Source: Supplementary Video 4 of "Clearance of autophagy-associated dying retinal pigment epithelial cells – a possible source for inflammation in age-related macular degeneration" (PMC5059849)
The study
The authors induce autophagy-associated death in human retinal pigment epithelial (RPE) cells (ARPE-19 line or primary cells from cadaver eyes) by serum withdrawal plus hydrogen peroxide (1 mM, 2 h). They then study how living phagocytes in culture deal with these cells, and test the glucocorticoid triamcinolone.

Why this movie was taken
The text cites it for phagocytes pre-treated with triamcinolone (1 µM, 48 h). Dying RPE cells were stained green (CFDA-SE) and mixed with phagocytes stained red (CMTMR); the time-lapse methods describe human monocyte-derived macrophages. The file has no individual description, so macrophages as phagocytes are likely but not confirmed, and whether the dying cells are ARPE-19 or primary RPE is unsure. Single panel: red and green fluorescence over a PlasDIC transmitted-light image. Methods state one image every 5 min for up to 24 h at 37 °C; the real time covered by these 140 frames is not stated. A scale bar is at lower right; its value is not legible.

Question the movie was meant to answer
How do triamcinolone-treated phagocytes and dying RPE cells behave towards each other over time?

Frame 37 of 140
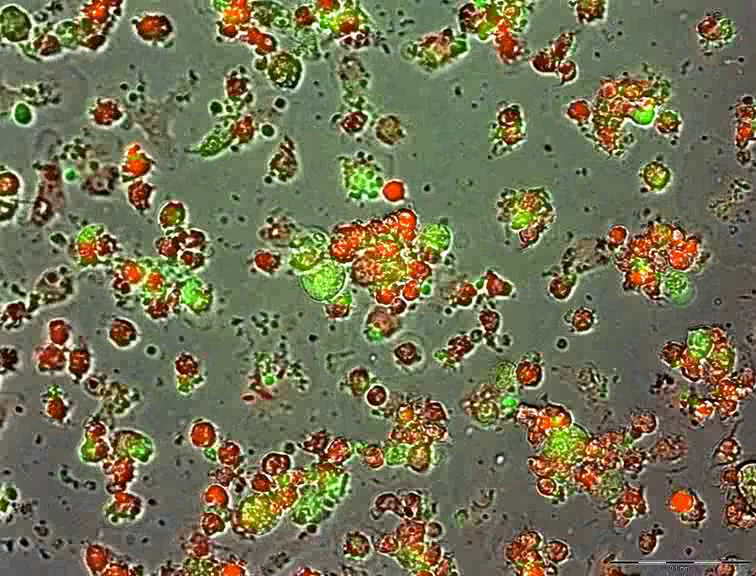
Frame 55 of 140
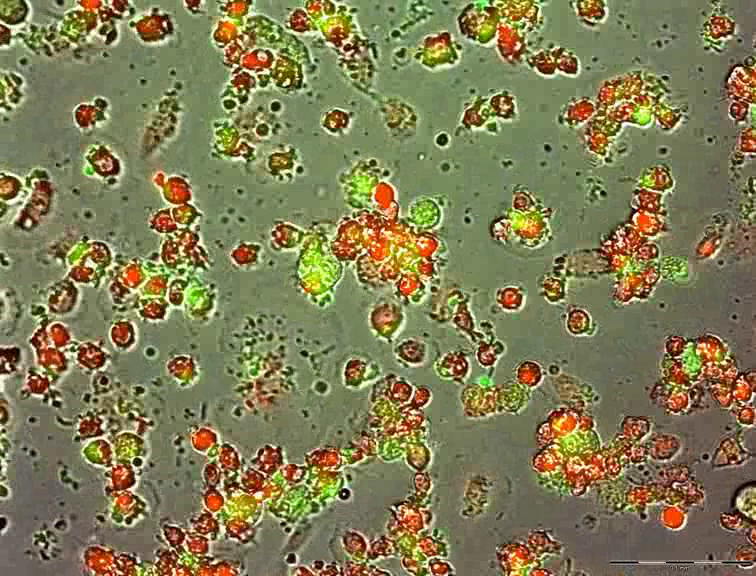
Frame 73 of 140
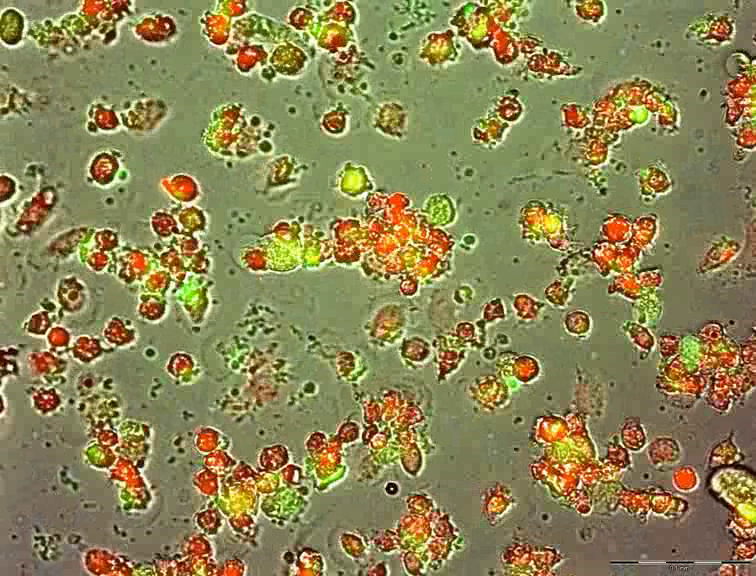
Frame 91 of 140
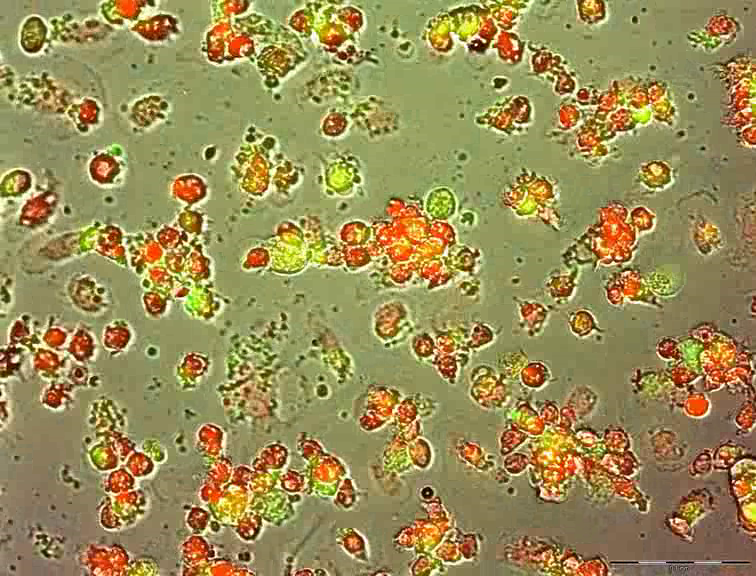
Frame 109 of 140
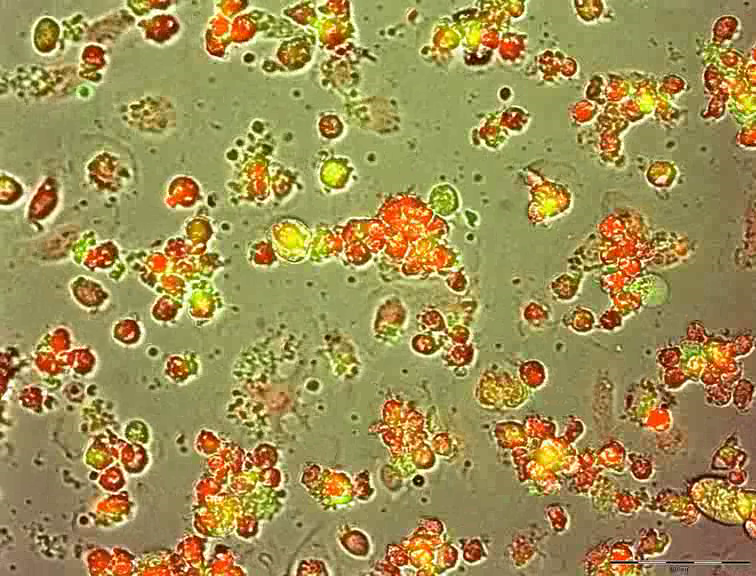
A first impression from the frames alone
An emptied RPE cell blebs repeatedly on its phagocyte-free side, and the granules stay out of the bleb. Seen: clear, smooth blebs with diffuse CFDA-SE signal appear around frames 24-40, 60-68, 80-96, 100 and 109. In the sampled frames they lie mostly on the side away from the attached phagocytes, and most granules stay in a compact mass at the base. Known: blebs form when membrane separates from cortex under internal pressure. Inference: phagocyte traction or squeezing may drive fluid to the uncovered membrane, while a gelled cytoplasmic core holds back granules. Repeated ballooning hours after leakage implies membrane that reseals or leaks slowly. Passive osmotic swelling could give the same shape if attached phagocytes simply block blebs elsewhere.

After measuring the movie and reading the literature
A dying cell keeps one clear blister
In one dying eye-pigment cell held at one side by immune cells, a single granule-free blister grew slowly and was there in every scored frame, usually on the free side; it did not bubble repeatedly, and ordinary swelling of a dead cell explains it at least as well as pumping by the immune cells, which was not tested.

The movie shows H2O2-killed RPE cells (green) among phagocytes (red). The first reader chose one granular green body hanging from the right-hand phagocyte cluster and described repeated ballooning on its free side. The tests that would settle the cause (dying cells without phagocytes, an impermeant dye, a contractility inhibitor) cannot be run on these files, so cause stays untested.

What is seen, in one cell: a clear lobe in 51 of 51 outlined frames between 9 and 111. It has far less texture than the core (median luminance SD 10.9 against 45.4; outside 3.3), so granules do stay out. It points away from the red cells in 46 of 51 (median 157 degrees); frames 15, 19, 99, 101 and 103 are exceptions.

'Repeatedly' does not survive the full frame rate. The lobe begins as a rim by about frames 5-9 and never vanishes through 111. Mean thickness rises from 8.8 to 15.8 px, rho 0.85 with time. Apparent episodes are moments when a body pulled and turned by phagocytes shows its lobe best. No cycles of leakage and resealing are needed.

Does traction drive it? No support, but no exclusion. Detrended thickness follows neither red coverage (rho 0.21, p 0.15) nor movement (rho 0.13, p 0.37); neither measure has a positive control. The opposite orientation (-0.76) is little stronger than with time-shifted series (-0.66, 10% as strong) or a fixed direction (-0.74), and phagocytes may simply hide lobes on their side. A granular body, probably the same cell, is free or nearly free late on; by eye an off-centre clear zone remains in 13 of 13 frames, 127-139, facing the nearest phagocyte at 127-128. Against my reading, identity is hidden at 117-122, that lobe is perhaps smaller, and from 131 it again points away from a phagocyte close by. Single similar examples occur in this movie, Video 6 and Video 3 (without granular core).

The simplest account, inferred, is a necrotic blister. Oxidative stress is a standard trigger, and such membranes leak while looking intact (PMC3513597). The source paper's Fig. 3 has PI-positive cells after this treatment. Macrophages can squeeze soft targets (PMC8585483), so some modulation is possible. Source passages and Figures 3-6 and Supplementary Fig. 1 do not show target blebs.

Verdict: real feature, wrong dynamics, mechanism unsupported, phenomenon ordinary.

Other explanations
1) Phagocyte traction or squeezing drives the fluid (about 15% as main driver). For: median angle 157 degrees, 46/51 above 90; lobe prominent when phagocytes climb the core (69-70, 93-96); lobe growth goes with time in contact; lobe not larger after release. Against: detrended cap does not follow red coverage (rho 0.21, p 0.15; the sign is in favour) nor body movement (rho 0.13, p 0.37). Neither measure has a positive control, so these nulls are weak. Direction coupling is little better than time shifts (mean cosine -0.76 against -0.66; 10% of shifts as strong) or than one fixed phagocyte direction (-0.74). 2) Phagocytes hide or block lobes on their side: very likely contributes to the angle; inseparable in 2D and compatible with the main account. 3) Repeated blebbing with resealing: contradicted at full frame rate for this cell (0/51 lobe-free frames), about 3%. 4) A phagocyte lamella or separate ghost: unlikely for most frames because the lobe turns with the core; possible for the large pale outline at 97-104 and that left at 114-116 beside a spread phagocyte. 5) Compression artefact: explains square green edges, not the curved luminance outline seen over successive frames.

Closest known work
Nearest opened: PMC3513597 (passages read): review of oncosis; ATP depletion or oxidative stress disrupts the cytoskeleton, pressure makes blebs, the membrane seems intact but becomes stepwise permeable. Same: blister on an oxidant-killed cell, slow leak. Differs: no phagocytes. Left as new: only that the blister lies opposite attached phagocytes, one cell, unproven as cause. PMC8585483 (passages read): macrophages squeeze soft targets, with partial eating and popping. Same: phagocyte force deforms targets. Differs: gel particles, no blister. PMC5059849: source paper (passages read). Abstract or listing only, not opened: PMC6946705 (forces at immune cell-target contacts), PMC7817837 (fluid cytoplasm in expanding live blebs, which retract), PMC4480731 (bubbling death, nuclear gas bubble, retarded at 37 degrees), PMC6796833 (engulfment of necroptotic and pyroptotic cells).

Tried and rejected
Automatic green tracking worked to about frame 116, then jumped between bodies; 117-140 were read by eye. Automatic lobe segmentation was not used because green is stored in square blocks. Cap against coverage and movement were null, without a positive control. A lobe torn off as an empty ghost at 112-116 was not convincing. A greyscale view of frames 1-8 was too contrasty to date the onset better than about 5-9. Corrected from my first version: seven searches, not eight; the 'seventeen MPEG blocks' phrase was an error for square compression blocks.

